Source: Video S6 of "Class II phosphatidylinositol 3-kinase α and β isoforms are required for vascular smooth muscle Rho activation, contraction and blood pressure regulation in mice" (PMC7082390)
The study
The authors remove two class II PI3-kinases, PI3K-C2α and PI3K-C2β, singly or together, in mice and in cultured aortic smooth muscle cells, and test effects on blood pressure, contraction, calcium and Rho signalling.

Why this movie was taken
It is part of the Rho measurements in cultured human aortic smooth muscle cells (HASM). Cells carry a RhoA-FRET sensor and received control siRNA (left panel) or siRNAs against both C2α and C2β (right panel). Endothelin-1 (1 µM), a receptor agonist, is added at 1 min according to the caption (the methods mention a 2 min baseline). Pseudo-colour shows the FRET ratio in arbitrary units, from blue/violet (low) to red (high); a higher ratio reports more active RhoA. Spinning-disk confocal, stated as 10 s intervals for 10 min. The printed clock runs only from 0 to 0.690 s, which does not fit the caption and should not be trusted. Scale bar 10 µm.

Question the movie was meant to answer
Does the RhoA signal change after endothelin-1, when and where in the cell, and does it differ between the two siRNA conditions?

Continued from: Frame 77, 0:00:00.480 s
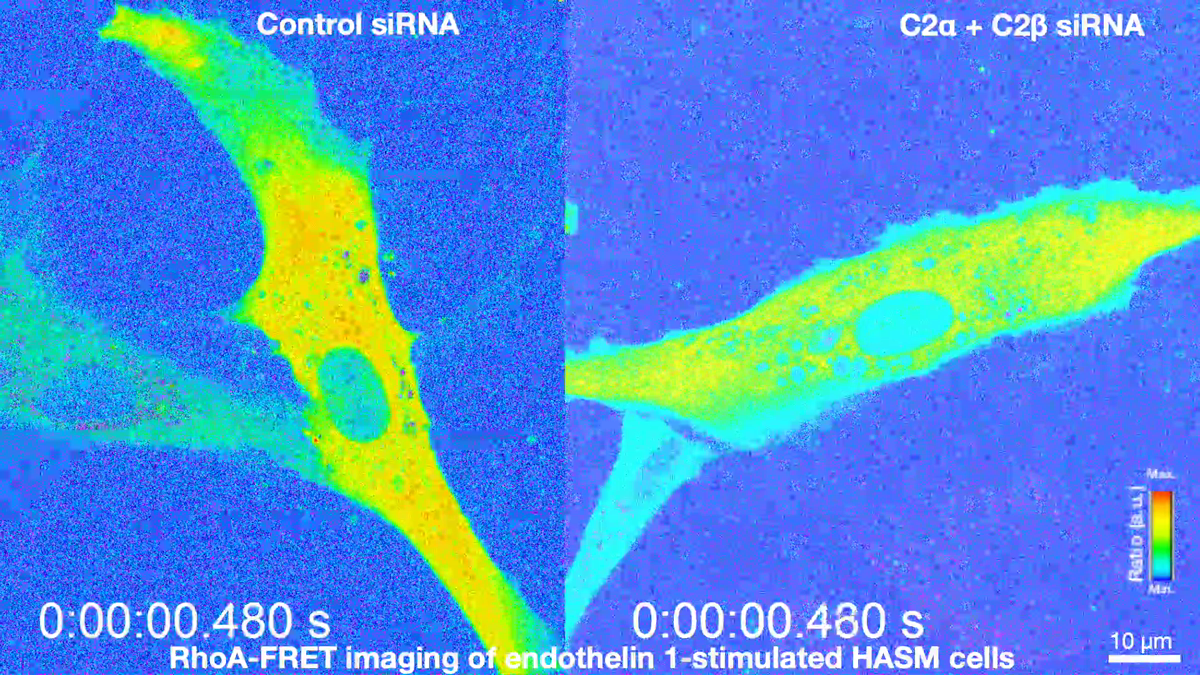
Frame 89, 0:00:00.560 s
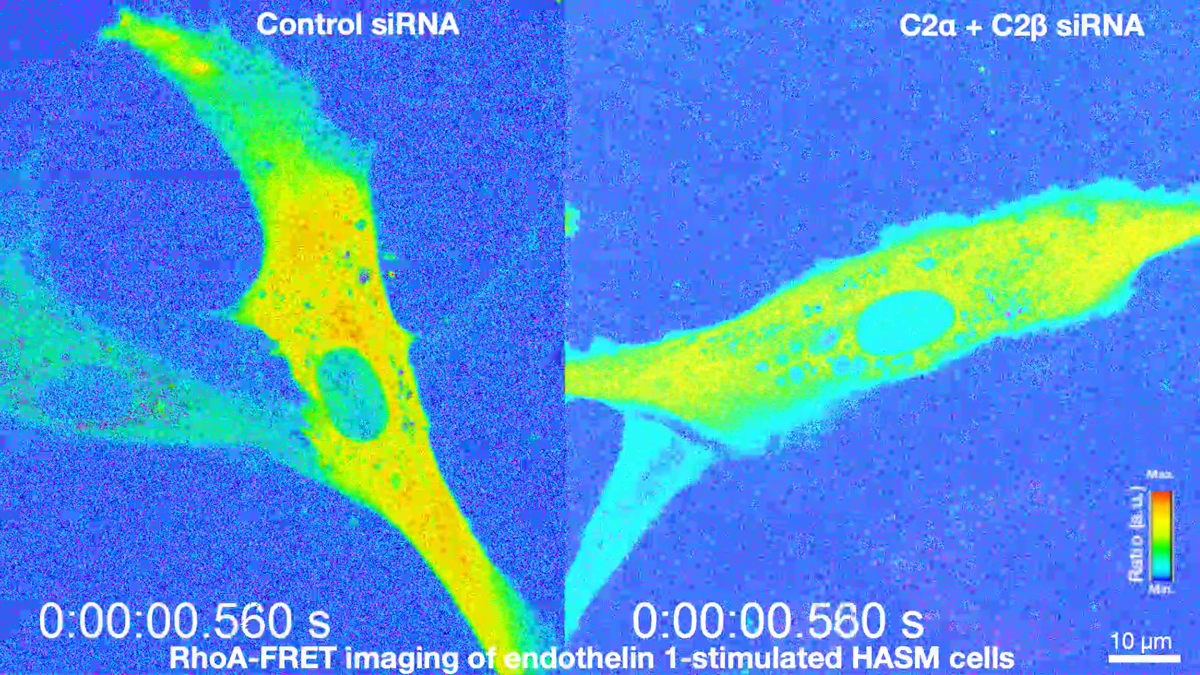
The control cell still holds its RhoA plateau in the body about 6 to 7 min after endothelin-1, if each clock step is 10 s, while its upper process goes on drawing in. The cytoplasm above the nucleus and the lower process keep their raised ratio with only small fluctuations, so the signal shows no clear sign of desensitising. In the upper process the high-ratio strip narrows to a small remnant, the sheet's area shrinks by about 6% and the tip withdraws about another 0.5 µm. That would fit local, possibly contractile, retraction. However, the coverslip speck and the spot beside the nucleus have now vanished and the nucleus is ringed by sharply outlined cytoplasm, which points to a higher focal plane as well. The two cannot be separated here.

The double-knockdown cell continues its slow upturn slightly and nears its starting ratio, including at the two ends. It does not exceed that start, so this looks like recovery from its earlier drift, although a weak, delayed response remains possible. Its small compartments keep rearranging around the nucleus, its margin changes only slightly, and it does not shorten.

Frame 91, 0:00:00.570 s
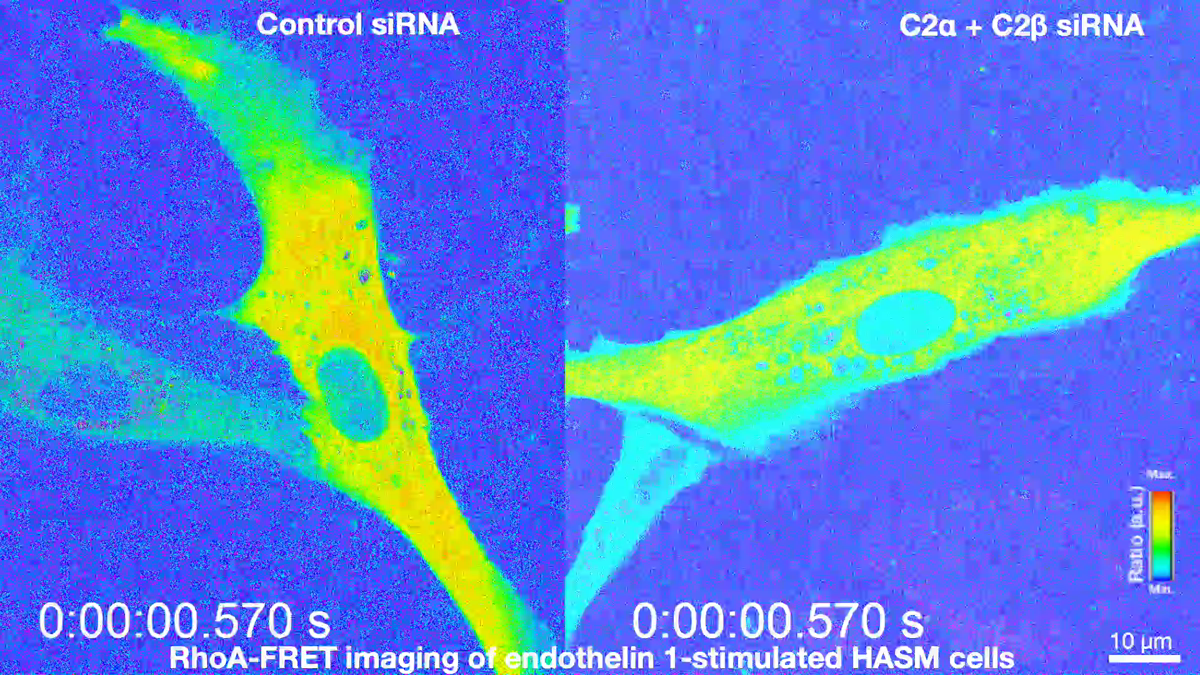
Neither cell visibly changes its RhoA activity over this single clock step, about 7.5 min after endothelin-1 if each step is 10 s. The control cell keeps its raised ratio in the cell body and lower process, with the nucleus and upper process still lower, and the double-knockdown cell stays at its intermediate level. Both cells keep their outlines and compartments, and neither shortens.

The highest-ratio patches above the control nucleus and in its lower process soften slightly, but this is not good evidence that RhoA is switching off. The cell-free areas of both panels shift at the same moment, which points to video encoding rather than a response in either cell. Similarly small, abrupt steps noted earlier, including the one at agonist addition, deserve the same caution. The slower, sustained rise in the control cell remains the better evidence for receptor-driven RhoA activation.

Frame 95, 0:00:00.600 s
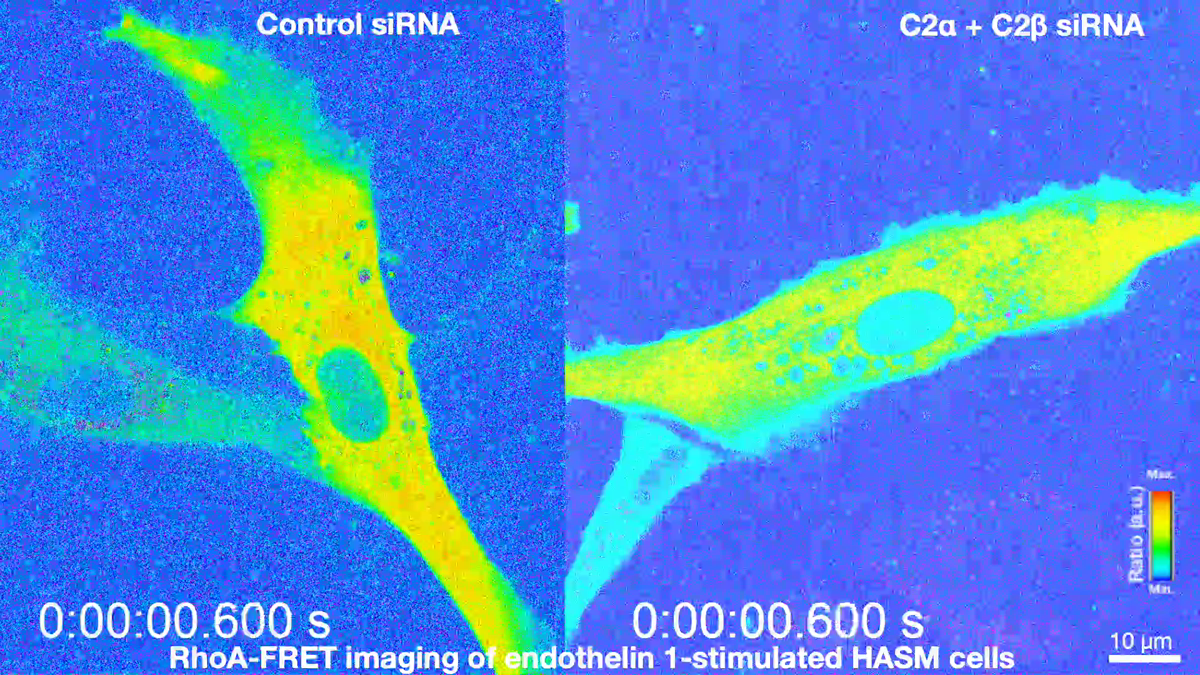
The control cell still holds its raised RhoA activity, now about 8 min after endothelin-1 if each clock step is 10 s. Its cytoplasm above the nucleus and in the lower process regains the little it lost in the abrupt step of the last note and otherwise neither climbs nor falls, so over these roughly 30 s GTP loading and hydrolysis probably stay near balance. The double-knockdown cell remains at its intermediate ratio, with at most a slight gain toward its ends. Its ruffles and compartments barely change, and it does not shorten. The control cell's narrow upper tip withdraws slightly further, continuing the drawing-in of that process.

In the control panel, the cell-free area and the dim neighbour also climb back to their levels before the abrupt step. A fall and recovery that touches cell and background alike supports the video-encoding explanation given there, so neither the drop nor this rebound reports RhoA. The thick cell body, which moves least through these swings, remains the more reliable evidence for sustained activation.

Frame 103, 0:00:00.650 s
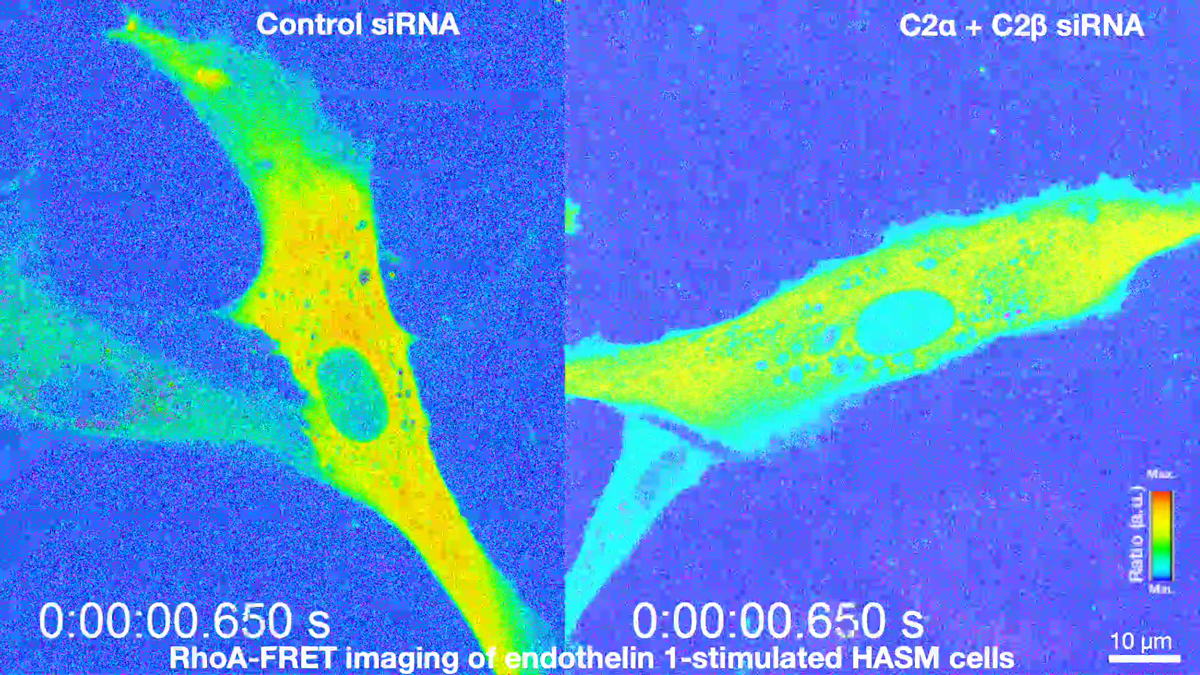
The control cell still keeps RhoA raised in its body and lower process almost 9 min after endothelin-1, if each clock step is 10 s, with no clear climb or decay. Its upper process continues to draw in slowly, and the higher-ratio strip near the tip is reduced to a small patch that sits slightly closer to the cell body. Retraction could gather cytoplasm into such a patch while the surrounding sheet thins, but a shifting focal plane through a sloping process would look similar, so the patch is not good evidence for local control of RhoA.

The double-knockdown cell holds its intermediate ratio, then steps slightly lower across the cytoplasm in the second half of the interval. The cell-free area around it is still unchanged at that moment and drops only later, so a background shift alone does not explain the fall; it could be a small loss of RhoA activity or an encoding step confined to the cell. It remains near the cell's starting ratio either way.

The control cell-free area moves up and down by small amounts while the cell body stays stable, which supports a real plateau there. The knockdown cell does not shorten.

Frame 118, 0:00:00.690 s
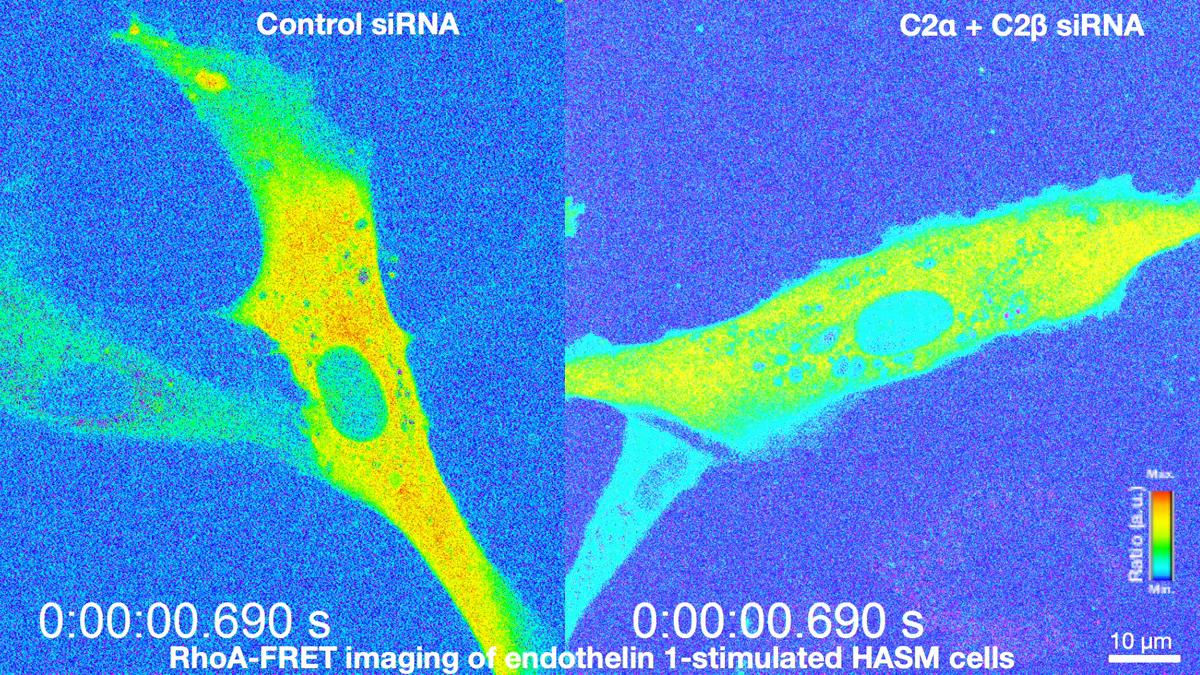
The control cell ends the recording with RhoA still raised in its body and lower process, about 9.5 min after endothelin-1 if each clock step is 10 s, so activation shows no clear decay. The double-knockdown cell stays near its starting ratio, keeping most of its slight late dip. The finer grain and small rise in the control cell-free area and dim neighbour at the last time point probably reflect video encoding, not a new RhoA response. The small high-ratio patch near the control cell's tip persists, and the upper process has stopped shrinking.

Overall, the control cell shows a modest, diffuse, sustained rise in its body, whereas the knockdown cell falls, recovers and ends no higher than it began. This fits C2α and C2β supporting agonist-driven RhoA activation, although an effect on resting activity cannot be excluded. In endothelial cells, C2α-dependent endocytosis is needed for Rho activation by VEGF receptor-2 on endosomes [PMC7933152], so a similar step may be missing here, but this movie resolves no endosomal signal. One cell per condition remains suggestive. Since just before agonist the control cell's upper process has lost about a quarter of its visible area and its tip has moved in about 3 µm; the knockdown cell's outline has not shrunk. That could be local contraction, but specks and thin sheets faded over the same minutes, so a focal shift is an equally serious explanation.

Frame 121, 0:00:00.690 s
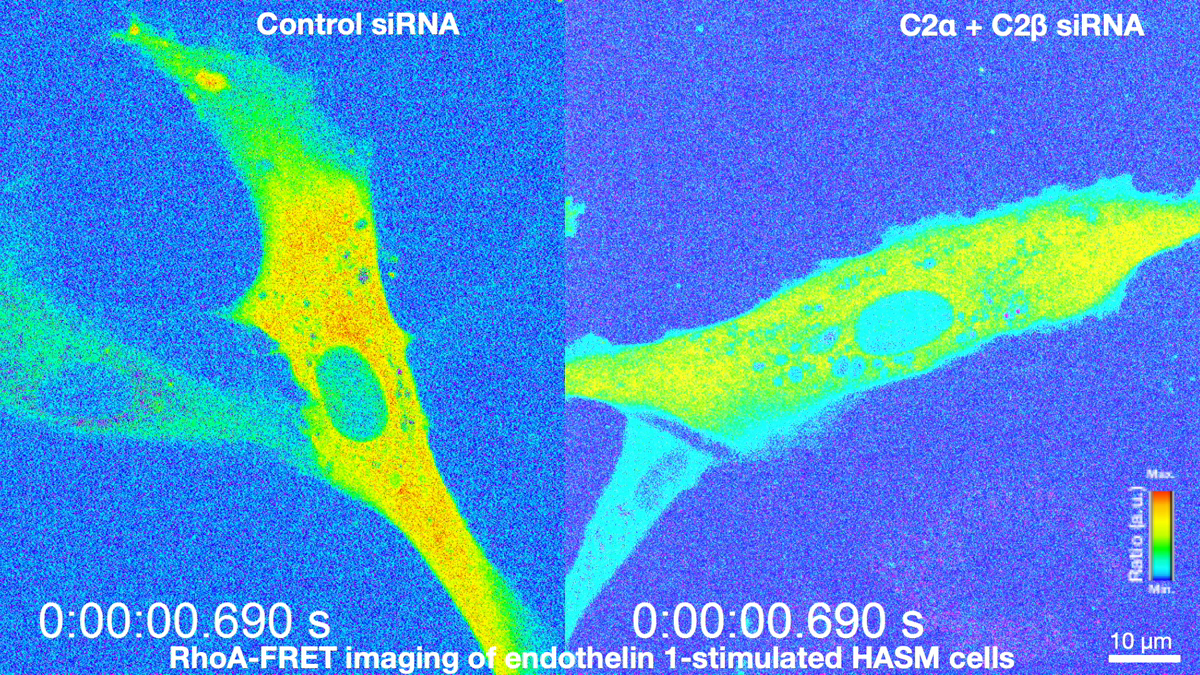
Neither cell changes its RhoA signal or shape here. Both panels keep the final clock reading, so this is probably the last acquired time point held on screen. The control cell's raised ratio in its body and lower process, and the double-knockdown cell's intermediate ratio, therefore add no new evidence that the response is sustained or blocked. Unchanged margins and compartments likewise do not mean that ruffling or vesicle movement has stopped.

Similar starting ratios in two different cells cannot exclude an effect of C2α and C2β loss on basal RhoA. The firmer comparison is each cell against its own baseline: the control cell body rises modestly after endothelin-1, and the knockdown cell ends no higher than it began. The recording ends before the control cell's signal clearly decays, so how long its RhoA stays active remains unknown.

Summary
In vascular smooth muscle, agonists such as endothelin-1 recruit exchange factors that load RhoA with GTP, and raised calcium can add to this through PYK2 and PDZ-RhoGEF [PMC12650322]. Rho kinase then restrains myosin phosphatase and sustains contraction. Taking each clock step as 10 s, the first 2 min are baseline: both cells are spread, with intermediate-to-high cytoplasmic ratios that slip slightly, and the knockdown cell ruffles. Endothelin-1 is marked at clock 0.120 (2 min). The control cell steps up in that frame, partly falls back within a minute, then climbs modestly from roughly 1 to 2.5 min after agonist. Its body gains a little more by 5 to 6 min, and body and lower process stay raised to the end, about 9.5 min after agonist. The double-knockdown cell declines from before agonist until about 2.5 to 3.5 min after it, by roughly as much as the control cell rises in its slow phase. It then recovers slowly and ends at or slightly below its starting ratio.

From about 3 min after agonist the control cell's upper process reads lower, its visible area falls by about a quarter and its tip moves in about 3 µm. The knockdown cell's outline does not shrink. Over the same minutes a speck on the coverslip, a spot beside the control nucleus and a thin sheet on the cell's flank fade, while the neighbour's nucleus emerges. A rising focal plane in that panel is therefore likely, alone or together with real retraction.

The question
The movie answers partly. RhoA signal rises after endothelin-1 in the control cell (compare 0.000 with 0.270 and 0.690), diffusely in the cell body and lower process, with no resolved membrane or endosomal focus. Between the first and last images the control body gains about 15% of the colour scale, whereas the knockdown cell gains nothing. This agrees with C2α and C2β supporting receptor-driven RhoA activation. However, part of the control rise is the one-frame step at 0.120. The companion ionomycin movie shows a similar step at its label, so encoding probably contributes. The climb up to 0.270 precedes the focal change and is the best evidence for real activation; the later gain overlaps it. The knockdown cell's recovery leaves a weak, delayed response possible. The ratio scale is arbitrary, thickness may contribute, and there is one main cell per condition. Effects on resting RhoA remain untested.

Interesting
1. The control cell's upper process shrinks and reads lower while a narrow strip near its tip briefly reaches a high ratio and then condenses to a patch that moves toward the cell body. RhoA-driven retraction could gather cytoplasm this way, but a focal plane rising through a sloping process would also do it. The change is clear; its cause is uncertain. Test with z-stacks, a volume marker, a RhoA-insensitive sensor and Rho kinase inhibition.

2. The knockdown cell and its neighbour are separated by a narrow slit that is already partly open in the first frame. It lengthens through the recording and is about 2 µm wide along most of the contact by the end. The contact may be loosening through altered adhesion or tension, or either cell may simply be shifting. Confidence in the widening is good, but low for any knockdown or agonist effect, because the opening began before both could be compared. Test by imaging cadherin and membranes in many pairs, with and without agonist.

3. The knockdown cell carries many low-reading compartments around its nucleus, up to about 2 µm across, already present before agonist and later rearranged. They could be endosomes altered by disturbed 3-phosphoinositide traffic; in U2OS cells, C2α knockdown makes vesicles accumulate at the recycling endosome [PMC5599018]. They could equally be ordinary vacuoles: the control cell has some, and the double-knockdown cell in the ionomycin movie has only a few small ones. Confidence is low. Test with Rab5, Rab11 and PI3P markers, counting compartments across cells and rescuing with siRNA-resistant C2α or C2β.

